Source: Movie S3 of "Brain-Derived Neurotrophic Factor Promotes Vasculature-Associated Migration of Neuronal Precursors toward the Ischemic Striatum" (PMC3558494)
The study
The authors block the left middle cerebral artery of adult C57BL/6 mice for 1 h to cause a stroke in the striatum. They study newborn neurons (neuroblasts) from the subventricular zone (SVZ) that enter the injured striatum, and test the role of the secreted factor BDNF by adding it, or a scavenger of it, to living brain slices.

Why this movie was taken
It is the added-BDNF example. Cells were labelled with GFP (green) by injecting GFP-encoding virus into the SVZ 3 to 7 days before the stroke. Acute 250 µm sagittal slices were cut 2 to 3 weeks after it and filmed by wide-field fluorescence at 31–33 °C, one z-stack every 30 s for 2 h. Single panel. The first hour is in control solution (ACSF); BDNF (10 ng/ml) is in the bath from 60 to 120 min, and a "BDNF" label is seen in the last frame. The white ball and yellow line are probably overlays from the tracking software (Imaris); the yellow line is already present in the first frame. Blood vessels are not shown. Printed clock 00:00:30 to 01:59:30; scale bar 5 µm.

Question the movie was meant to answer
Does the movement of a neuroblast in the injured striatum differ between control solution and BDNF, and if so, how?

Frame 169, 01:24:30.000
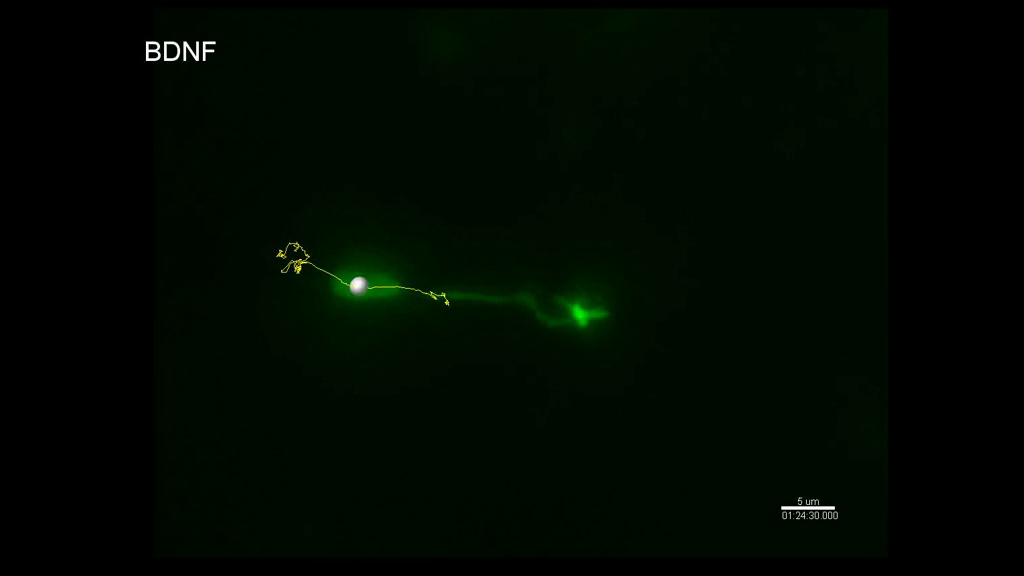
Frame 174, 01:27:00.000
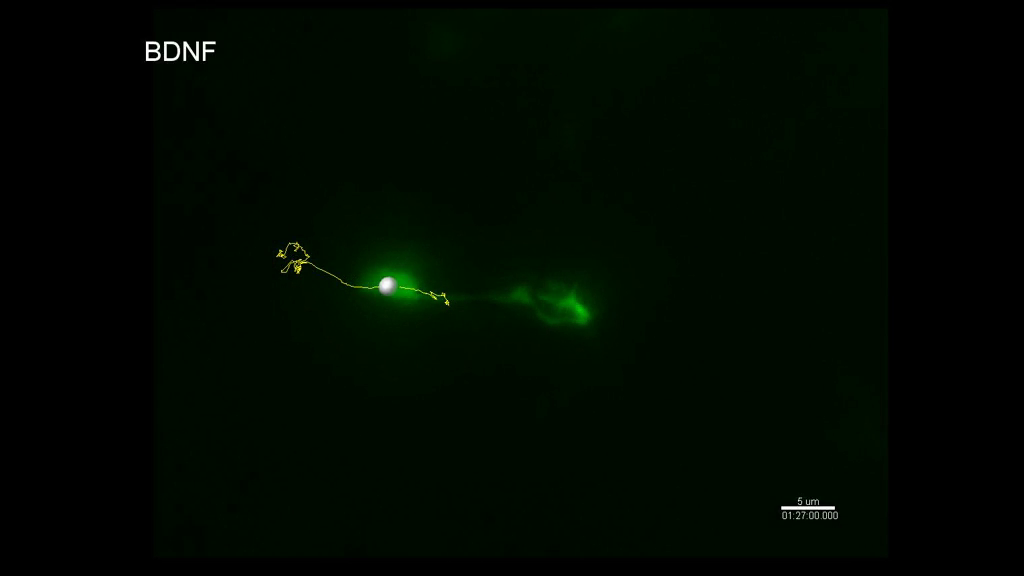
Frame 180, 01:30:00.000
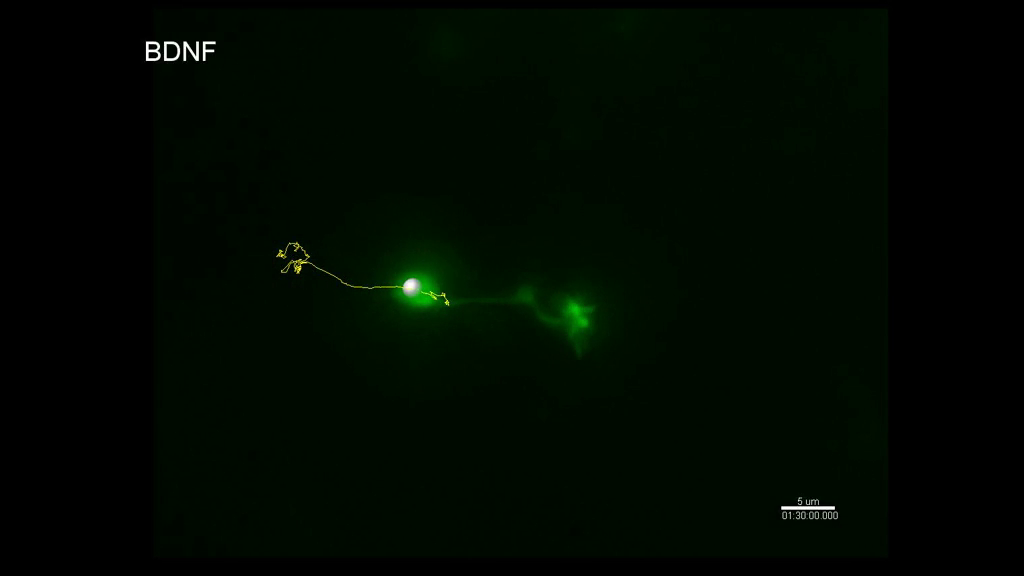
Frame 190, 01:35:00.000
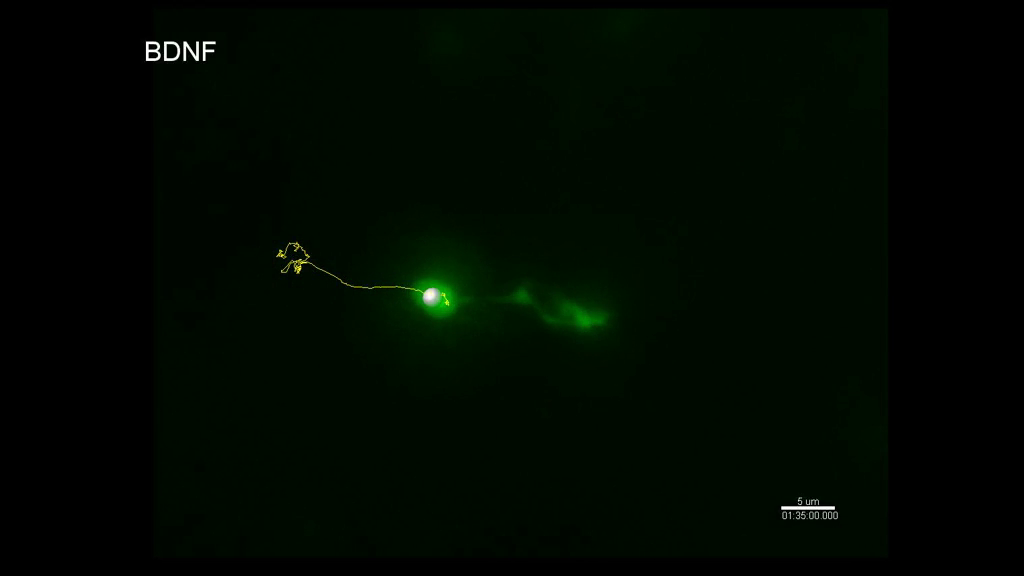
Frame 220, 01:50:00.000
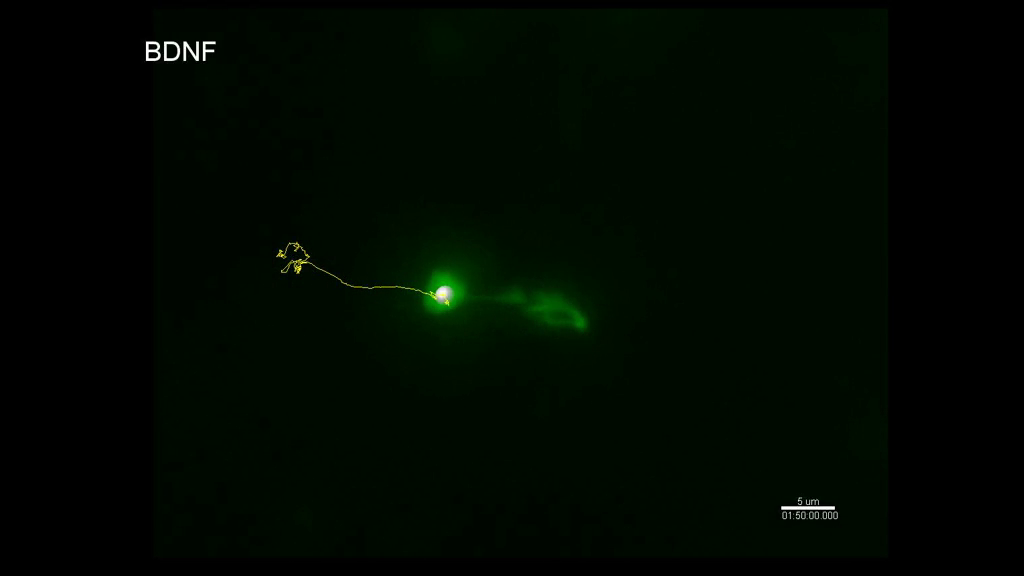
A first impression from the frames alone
A packet of cytoplasm runs ahead of the soma, stops at the fork, and is not followed by lasting front extension. The frames show a GFP-bright thickening leave the region ahead of the soma and travel about 6 µm in about 2 min. It halts as a small swelling just behind the growth cone and persists for many minutes before shifting back and fading. The process behind it thins, so this looks like a discrete packet rather than general filling. At roughly 3 µm/min it seems slow for fast microtubule cargo. By inference it resembles the actin-rich, growth-cone-like waves described along processes of cultured neurons, though a centrosome-containing swelling or peristaltic flow is also possible. A swelling that detaches from the soma and outruns it by many micrometres is not the usual short-range dilation of saltatory migration. Growth-cone shape becomes more looped around its arrival, but the tip gains no lasting ground.

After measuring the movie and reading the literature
Blob of cytoplasm runs ahead of moving neuron
In one newborn neuron filmed in stroke-injured brain, a small bulge of cell content ran ahead of the moving cell body once, stopped near the tip of its front arm and slowly faded; it resembles the known swelling that precedes body movement, but its cause was not tested.

What could not be tested comes first: the movie has only GFP and a compressed projection, so nothing here identifies what the bulge contains or what drives it. The claim kept is one event in one cell.

A newborn neuron, its growth cone about 28 µm ahead, moves little overall in the control hour. Some 16-18 min into BDNF its soma starts forward. During the fastest part of that advance a thickening runs along the leading process and draws a single slanted ridge in the kymograph. The peak goes from x about 455 in frame 169 to 520-522 in frames 173-174: 6 µm in 2-2.5 min, or 2.5-3 µm/min. A line search scored it 157, against at most 24 in frames 1-150, though it covered only part of the process. The shaft lost about as much signal as the stopping place gained. The stopping place was a bend already slightly bright. The bulge lasted over 25 min, drifted back about 1 µm and faded; the tip made no lasting gain, as throughout the movie.

The first reader thought it unusual for a swelling to outrun the soma by many micrometres. In MGE interneurons, swellings extend 13 µm on average and last about 11 min before the soma follows; here the lead was 9 µm. Movie S1, without BDNF, shows by eye in one cell swellings ahead of the soma, one of which it enters. So I favour a migration-cycle swelling, at about 55%.

Several measurements go against this. The soma stopped about 4 µm short. The bulge lasted more than twice the published mean and parked far out. The soma front bulged forward in the control hour without a detected packet. The lasting gain needs no supply from the soma, which favours passive bunching (22%). An actin wave (18%) fits the speed and lack of net growth, but this packet stopped short of the growth cone and the shaft behind thinned; the absence of waves in one hour is weak evidence. The yellow track hides part of the path, so departure from the soma is inferred.

The passages I searched in the source paper do not mention swellings, and Fig 7B's 30-min steps miss the transit. One event cannot show a BDNF effect. What is left as new is the setting and the distal, long-lived, unentered bulge: a new case of a known kind, of modest interest.

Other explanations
1) Passive bunching of cytoplasm or membrane as the soma advances on a process held at bend and tip (about 22%). For: shaft loss is close to bulge gain; simultaneous with soma advance; collects at a pre-existing bend. Against: a discrete peak moving about twice as fast as the soma; transient excess of about 6-7k at frames 170-172. May be the mechanism of the main explanation. Untested.
2) Actin (growth-cone-like) wave (about 18%). For: 2.5-3 µm/min matches 2-3 µm/min; waves widen neurites seen with a volume marker, run anterograde and need not lengthen the neurite. Against: it stops short of the growth cone, whereas waves merge with it; the shaft behind thinned, whereas widening persists behind waves. Rate is weak evidence: at 1-3 waves per hour in cultured hippocampal neurons, none in one control hour can occur by chance. Untested without an actin label.
3) Focus or display artefact (about 5%). Against: discrete moving peak with depletion behind it; no duplicated frames. For: growth-cone sharpness varies, projection only, saturated display.
BDNF as cause: cannot tell. 1 event, 1 cell, about 24 min after addition; similar swellings by eye in S1 without BDNF.

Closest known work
Nearest: PMC7642122 (passages opened): MGE interneuron swellings extend about 13 µm, last about 11 min, then the soma moves in. Same: bulge ahead of the soma, similar distance, linked to soma movement. Left as new: adult SVZ neuroblast in post-stroke striatum; distal parking; >25 min; not entered within the movie (1 event).
PMC5532600 (passages opened): review of dilation/swelling before nuclear movement; placed in the proximal process.
PMC4522564 (passages opened): rostral swelling with centrosome/Golgi, set off by constrictions, in embryonic MGE cells.
PMC4805541 (passages opened): actin waves, 2-3 µm/min, widen neurites, followed by tip growth; cultured neurons (earlier reports in slices). Differs in tip outcome.
PMC5741660 (passages opened): actin waves without net elongation; merge with the growth cone.
PMC6724882 (Bellion 2005): tried, not open, so its swelling data were not checked.
PMC10924819 (search abstract only): growth cone of migrating neurons in injured brain.

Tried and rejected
Duplicated frames: none. Whole-process brightening: rejected, moving peak with depletion behind. Further packets: no second clear event at x=458-512. Lasting tip extension or clear retraction on arrival: neither exceeds ordinary fluctuation. Delivery to the growth cone: integrated signal 226k before, 231k after, within frame-to-frame spread, so not shown. First soma tracking was confounded by the ball and track overlay and replaced by a masked profile. Movie S2 unusable. Movie S1 not measured by kymograph.

